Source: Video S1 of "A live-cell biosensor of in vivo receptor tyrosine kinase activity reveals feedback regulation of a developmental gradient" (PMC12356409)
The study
The authors tag receptor tyrosine kinases at their own genes with a biosensor called pYtag and image it in living tissue. Here the receptor is Torso, which is present throughout the syncytial embryo; its ligand, Trunk, is active only at the embryo's poles.

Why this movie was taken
To follow receptor activity live through nuclear cycles (NC) 11 to 14 in an embryo labelled WT carrying Torso::pYtag. When Torso's tag is phosphorylated, it recruits fluorescent Clover-ZtSH2 to the membrane, so brighter signal is read as more active receptor. Single panel showing one end of the embryo, probably the posterior (not labelled). False colour runs from dark (205) through purple and orange to white (688). Yolk granules can autofluoresce as bright circles. Clock 00:00 to 00:57 (read as h:min), 20 frames, about 3 min apart. Scale bar 50 µm.

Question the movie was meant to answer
Where is Torso active near the embryo's pole, and does its level or extent change over these nuclear cycles?

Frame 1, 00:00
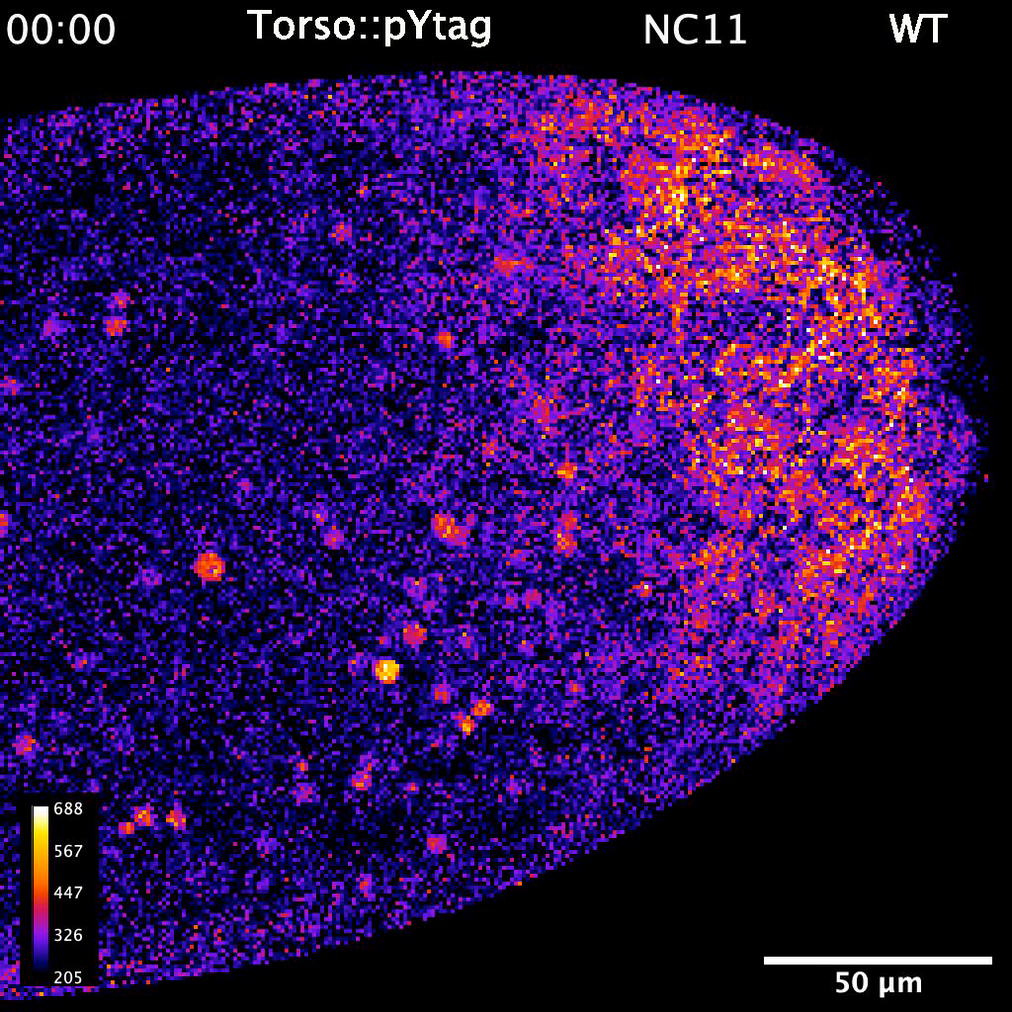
The fly embryo is still a syncytium in NC11: its nuclei share one cytoplasm and lie beneath a single, continuous plasma membrane. Torso sits in that membrane all around the embryo, so position is set by the ligand. Trunk becomes active only at the poles, in the fluid between membrane and eggshell, where it binds Torso and makes the receptors phosphorylate one another. From other work, this drives Ras and ERK signalling, relieves Capicua repression and turns on terminal genes such as *tailless* and *huckebein*. Abundant Torso near the pole is also thought to trap ligand and keep it from spreading. Here the phosphorylated tag recruits Clover-ZtSH2, so the movie tests whether this active zone holds, grows or fades as nuclei divide.

Torso is already active at the start: recruited reporter forms a bright cap reaching roughly 70–80 µm from the pole, and a weak excess over the trunk continues to about 120 µm when averaged. The cap is patchy, perhaps from folds in the membrane over the nuclei, though noise contributes. The dim sliver on one side of the tip is darker even than the trunk cytoplasm, so it is probably fluid between embryo and eggshell rather than membrane carrying inactive Torso. Isolated round spots in the trunk are most likely autofluorescent yolk, rather than active receptor.

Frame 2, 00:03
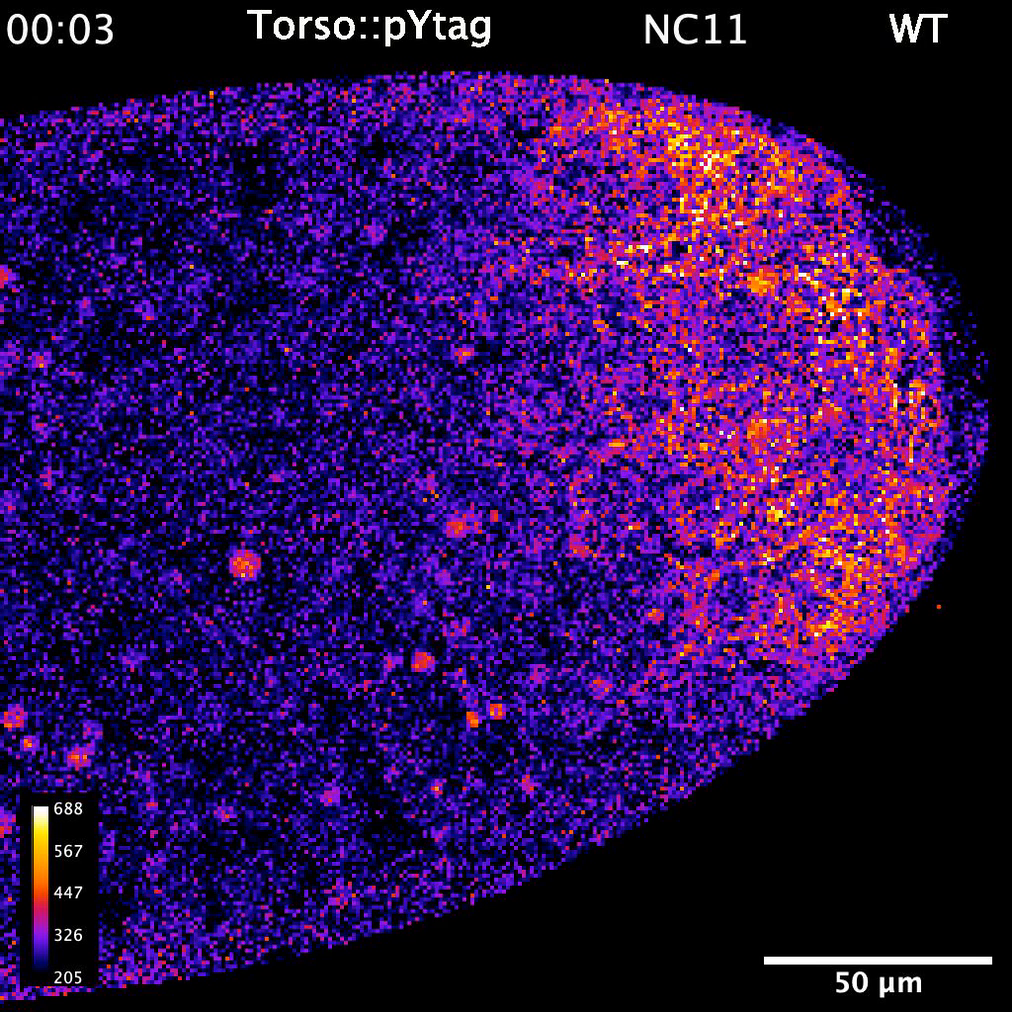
Torso activity holds steady over these three minutes of NC11: the cap of recruited reporter keeps about the same reach, brightness and graded edge toward the trunk. Since phosphatases and receptor uptake would normally be expected to remove active receptor, a steady level probably means that Trunk keeps engaging Torso about as fast as the signal is lost, although one interval cannot show turnover. The bright patches within the cap have rearranged, which could come from the membrane reshaping over the nuclei, a small change of focus, or noise, so they need not mark local switching of receptors.

The round bodies in the trunk behave differently. The largest shifts roughly 7–8 µm toward the pole, and several nearer the cap move less. The brightest one is no longer bright: it has either left the focal plane or become the much dimmer body that now lies about 8 µm closer to the pole. Their movement while the cap stays put fits yolk carried by cytoplasmic flow, and supports not counting them as Torso activity.

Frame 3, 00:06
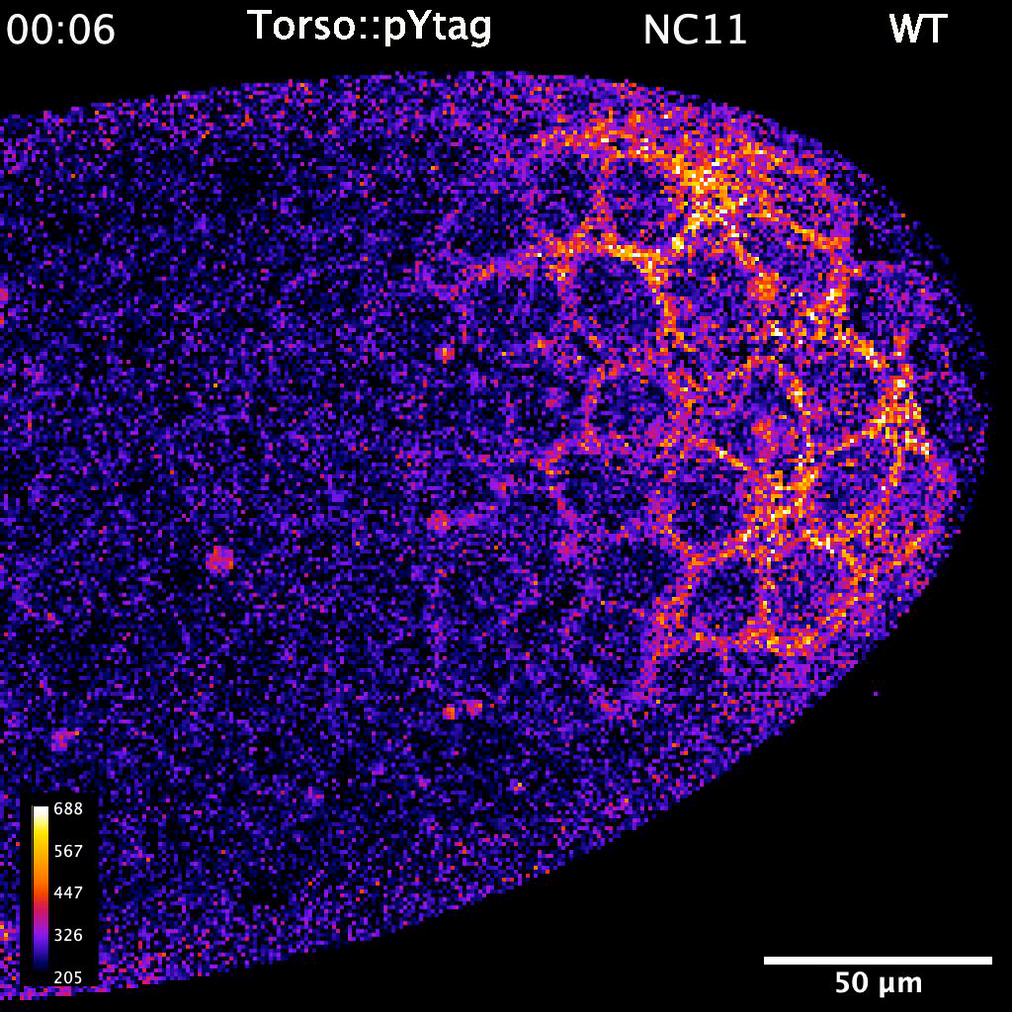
The membrane around the pole has folded down between the nuclei, and active Torso is carried in those folds. The even cap of recruited reporter has resolved within three minutes into a network of polygons about 15–20 µm across, with bright edges and dark interiors. These are probably the furrows that, from other work, ingrow around each dividing nucleus and keep neighbouring spindles apart (PMC4359736), so NC11 is probably entering mitosis.

The brighter edges need not mean that Torso is more active, because furrows seen edge-on stack two membranes in the light path. Faint outer edges can now be traced to about 110–120 µm from the pole. Folding has concentrated weak activity there rather than added to it: averaged across that outlying zone, signal above the trunk was already present at 00:00 and is now slightly lower. Furrows presumably form in the trunk too, yet none show there, as expected if Trunk is missing.

The trunk yolk has reversed, moving about 4–6 µm away from the pole, which fits back-and-forth cytoplasmic flow.

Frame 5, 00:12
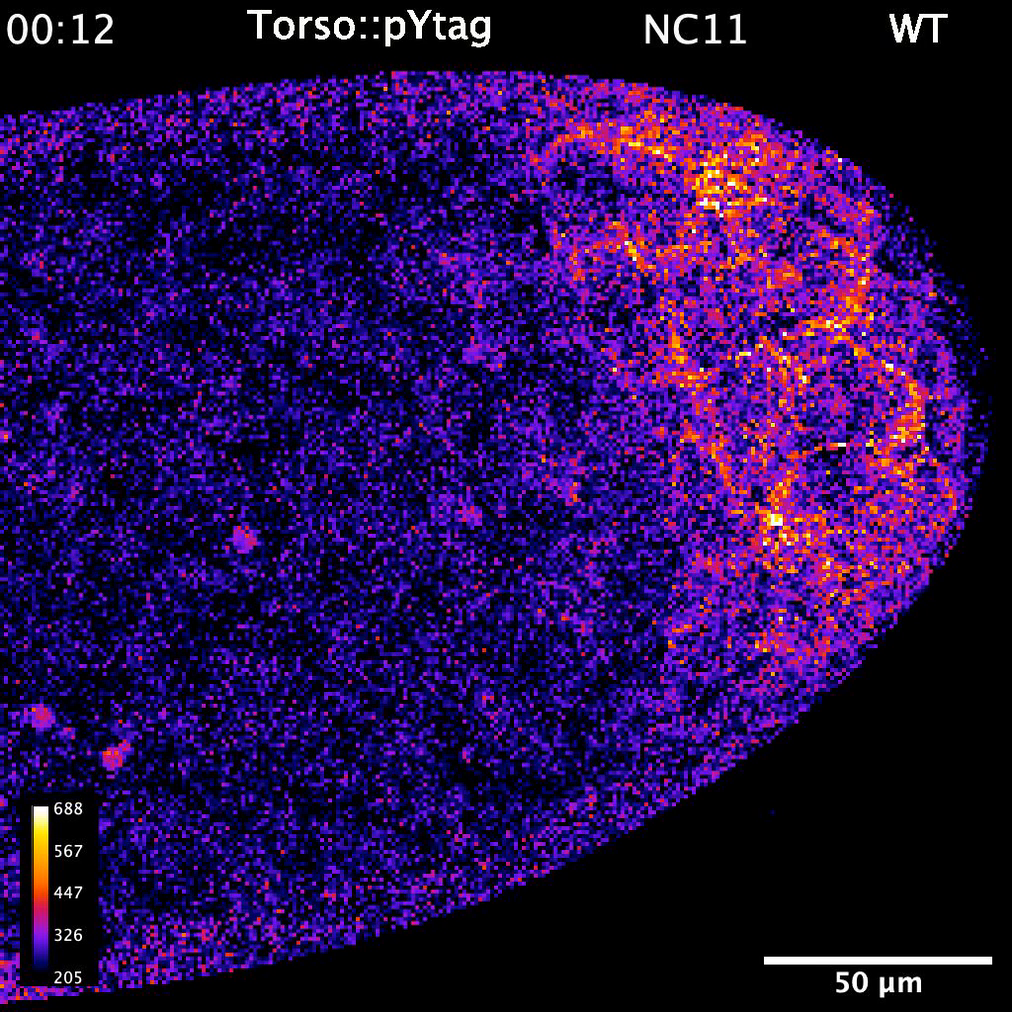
The membrane folds around the pole are retracting, so active Torso is spreading back over a smoother surface. The polygon edges first fade on the trunk side by 00:09. By 00:12 most of the network has dissolved into a diffuse, patchy cap, leaving only broken edges nearer the pole. In other work, syncytial furrows are deepest in metaphase and regress from anaphase (PMC4359736). This loss therefore fits exit from NC11 mitosis, although no nuclei are marked here.

The bright cap again ends about 70 µm from the pole along the midline, and reaches farther along one flank. The weak activity beyond it is not fully restored: between 80 and 120 µm from the pole, average signal above the trunk is now roughly half or less of its 00:00 level, although both frames are smooth. Folding alone therefore does not explain the weaker margin, and a fall in active receptor there is plausible, though fading of out-of-focus yolk light or a focal shift could contribute. The strong polar signal shows that Torso stays active as the membrane reshapes.

The trunk yolk barely moves until 00:09, then travels roughly 7–13 µm toward the pole, another reversal of cytoplasmic flow.

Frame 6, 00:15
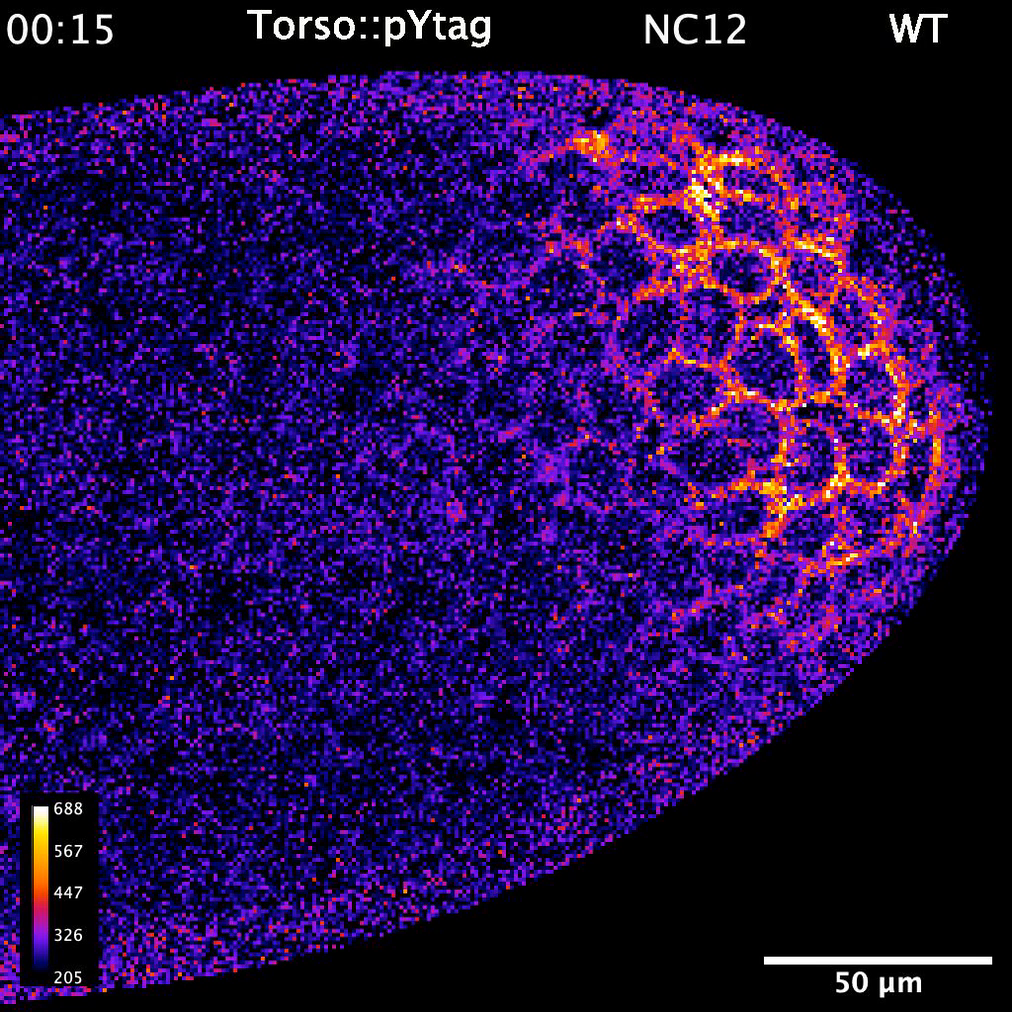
The embryo has entered NC12, according to the printed label, and its surface has refolded around the nuclei, gathering active Torso into sharp rims again. Within three minutes the diffuse cap has become rounded compartments about 13–17 µm across, slightly smaller than the earlier ones, as expected if more nuclei now share the surface. Some neighbours have separate, parallel rims, suggesting membrane bulges over new daughter nuclei that do not yet fully abut. In other work, furrow ingression begins at the start of each new cycle (PMC5786337). Because folds can return this early, the 00:06 network alone was weak evidence for mitosis.

Torso activity has survived the transition without an obvious break. The brighter rims may again reflect stacked membrane rather than more active receptor. Strong signal reaches roughly 80 µm from the pole, and faint rims can be followed to about 120 µm. Average signal in that outlying zone is essentially unchanged from 00:12, so folding has made weak activity visible again without new activation there. This gives no support for ligand spreading within these three minutes.

Most trunk yolk bodies have vanished, probably out of focus, leaving one faint spot, so a focal shift may also sharpen the rims.

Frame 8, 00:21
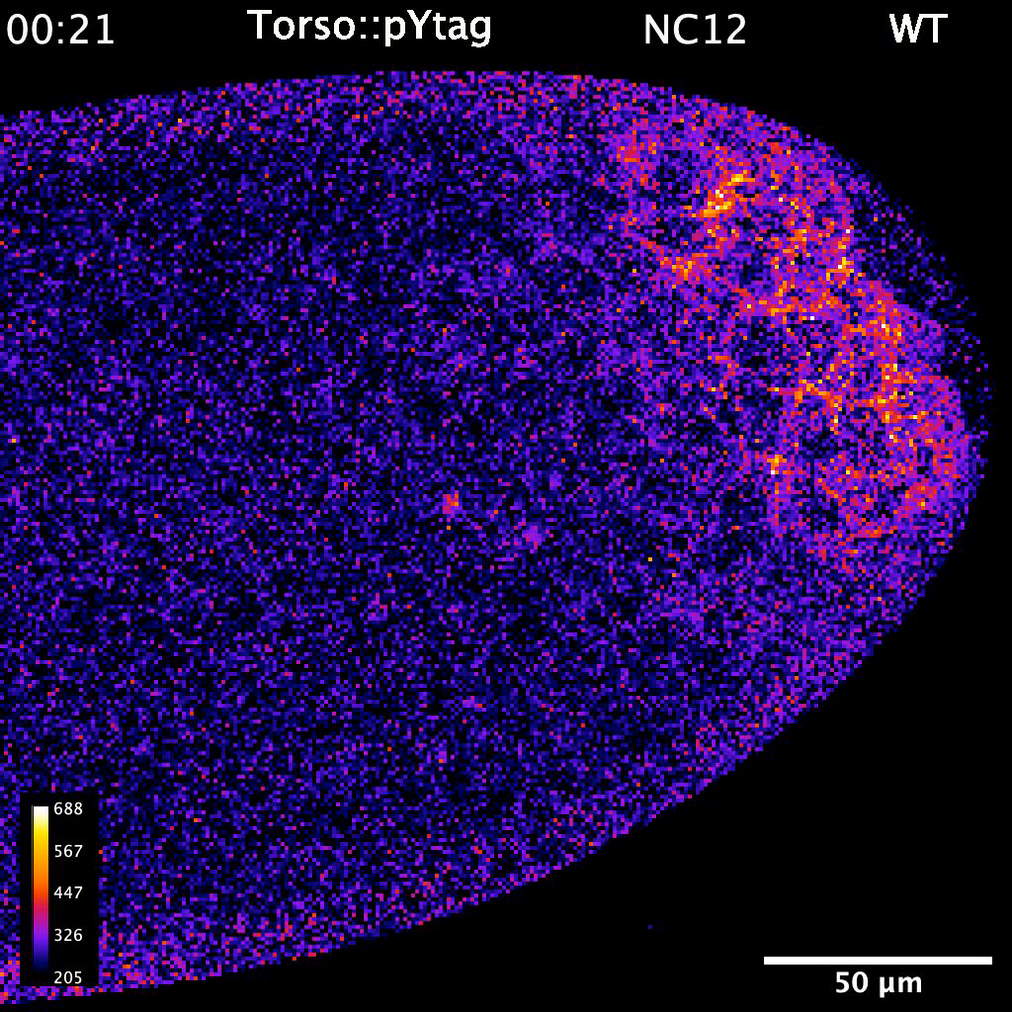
The membrane folds of NC12 have joined up and then largely dissolved, spreading active Torso back across the polar surface. At 00:18 many parallel rims have merged into single shared edges, as expected if neighbouring bulges pressed together to form continuous furrows. The compartments remain about 13–15 µm across and nearly as numerous as at 00:15; some dividing rims have only become faint. By 00:21 most rims have given way to a dimmer, patchy cap. Furrow withdrawal late in mitosis would explain this, but the label still reads NC12 and no nuclei are marked, so interphase remodelling or a focus change remains possible.

Torso remains active, reaching about 55–60 µm along the midline and 80 µm along one flank. There, peak signal falls while the regional average changes little, which favours redistribution. On the opposite flank the average also falls, so some loss of visible activity at that margin is not excluded. Outlying edges have again disappeared with the folds.

A faint, nearly stationary yolk spot persists in the trunk.

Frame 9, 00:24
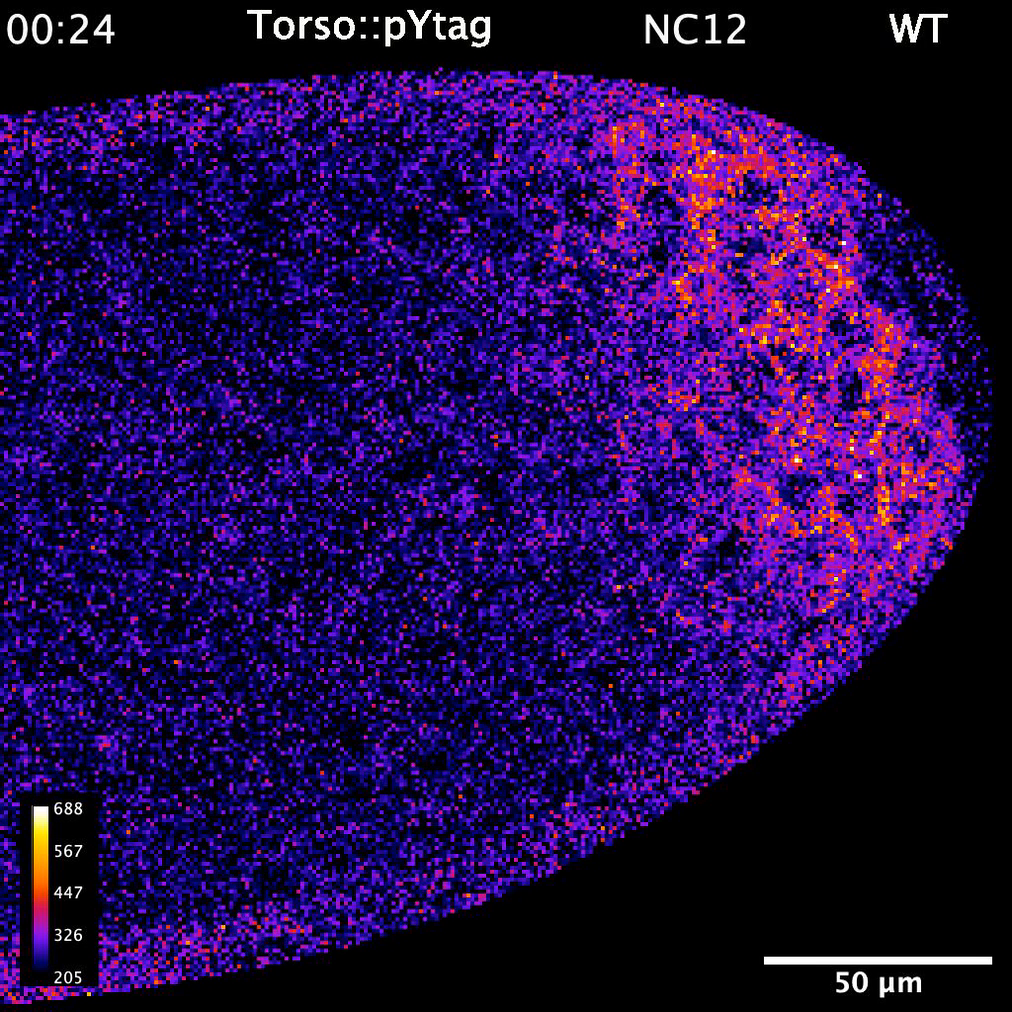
The polar membrane is now largely without joined folds, and active Torso is spread more evenly across it. The remaining long rims and the brightest cluster at 00:21 have broken up, while recruited reporter has filled in along the midline and toward the opposite flank. The cap again reaches about 65–75 µm along the midline, close to its extent at 00:12. This makes the shorter reach at 00:21 more likely an effect of membrane shape or focus than a lasting loss of activity, though a brief dip and recovery at the margin remains possible. The weak activity farther out has not recovered in the same way: between 80 and 120 µm, average signal above the trunk is only about a third of its 00:00 level.

Small dark gaps, roughly 4–8 µm across, now interrupt the cap. They could be spaces over individual nuclei, where little membrane lies in the focal plane, but some may be noise, and they do not establish the mitotic stage. The faint trunk spots have gone, probably out of focus, so a focal shift may contribute to the broader cap. The trunk itself still shows no comparable Torso activity.

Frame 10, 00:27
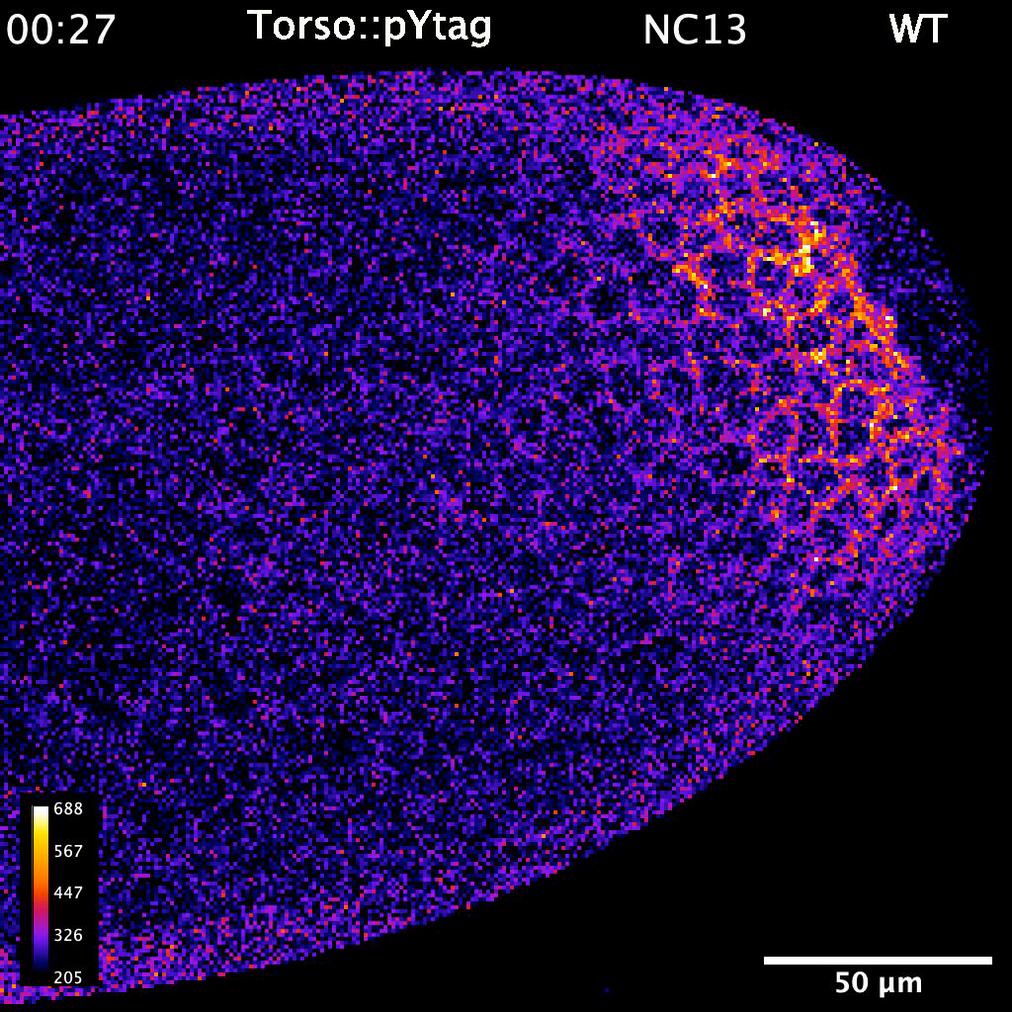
The embryo is now labelled NC13, and its polar membrane has refolded around the more numerous nuclei, drawing active Torso back into rims. The patchy cap has become a mesh of rounded compartments about 8-11 µm across, compared with 13-17 µm when NC12 began. That shrinkage is close to the √2 expected if the number of nuclei sharing the surface doubles, although no nuclei are marked. The mesh has dissolved just before both label changes and re-formed after them, so the smooth stage at 00:21-00:24 was probably the exit from NC12 mitosis, which I had left open.

Torso activity persists through this second transition. Rims brighten as compartment interiors darken, favouring concentration of active receptor into folds over new activation. Strong signal reaches about 50 µm from the pole along the midline and 70 µm on one flank, while faint rims extend to roughly 90-100 µm. The active zone therefore shows no clear expansion, and the trunk remains near background.

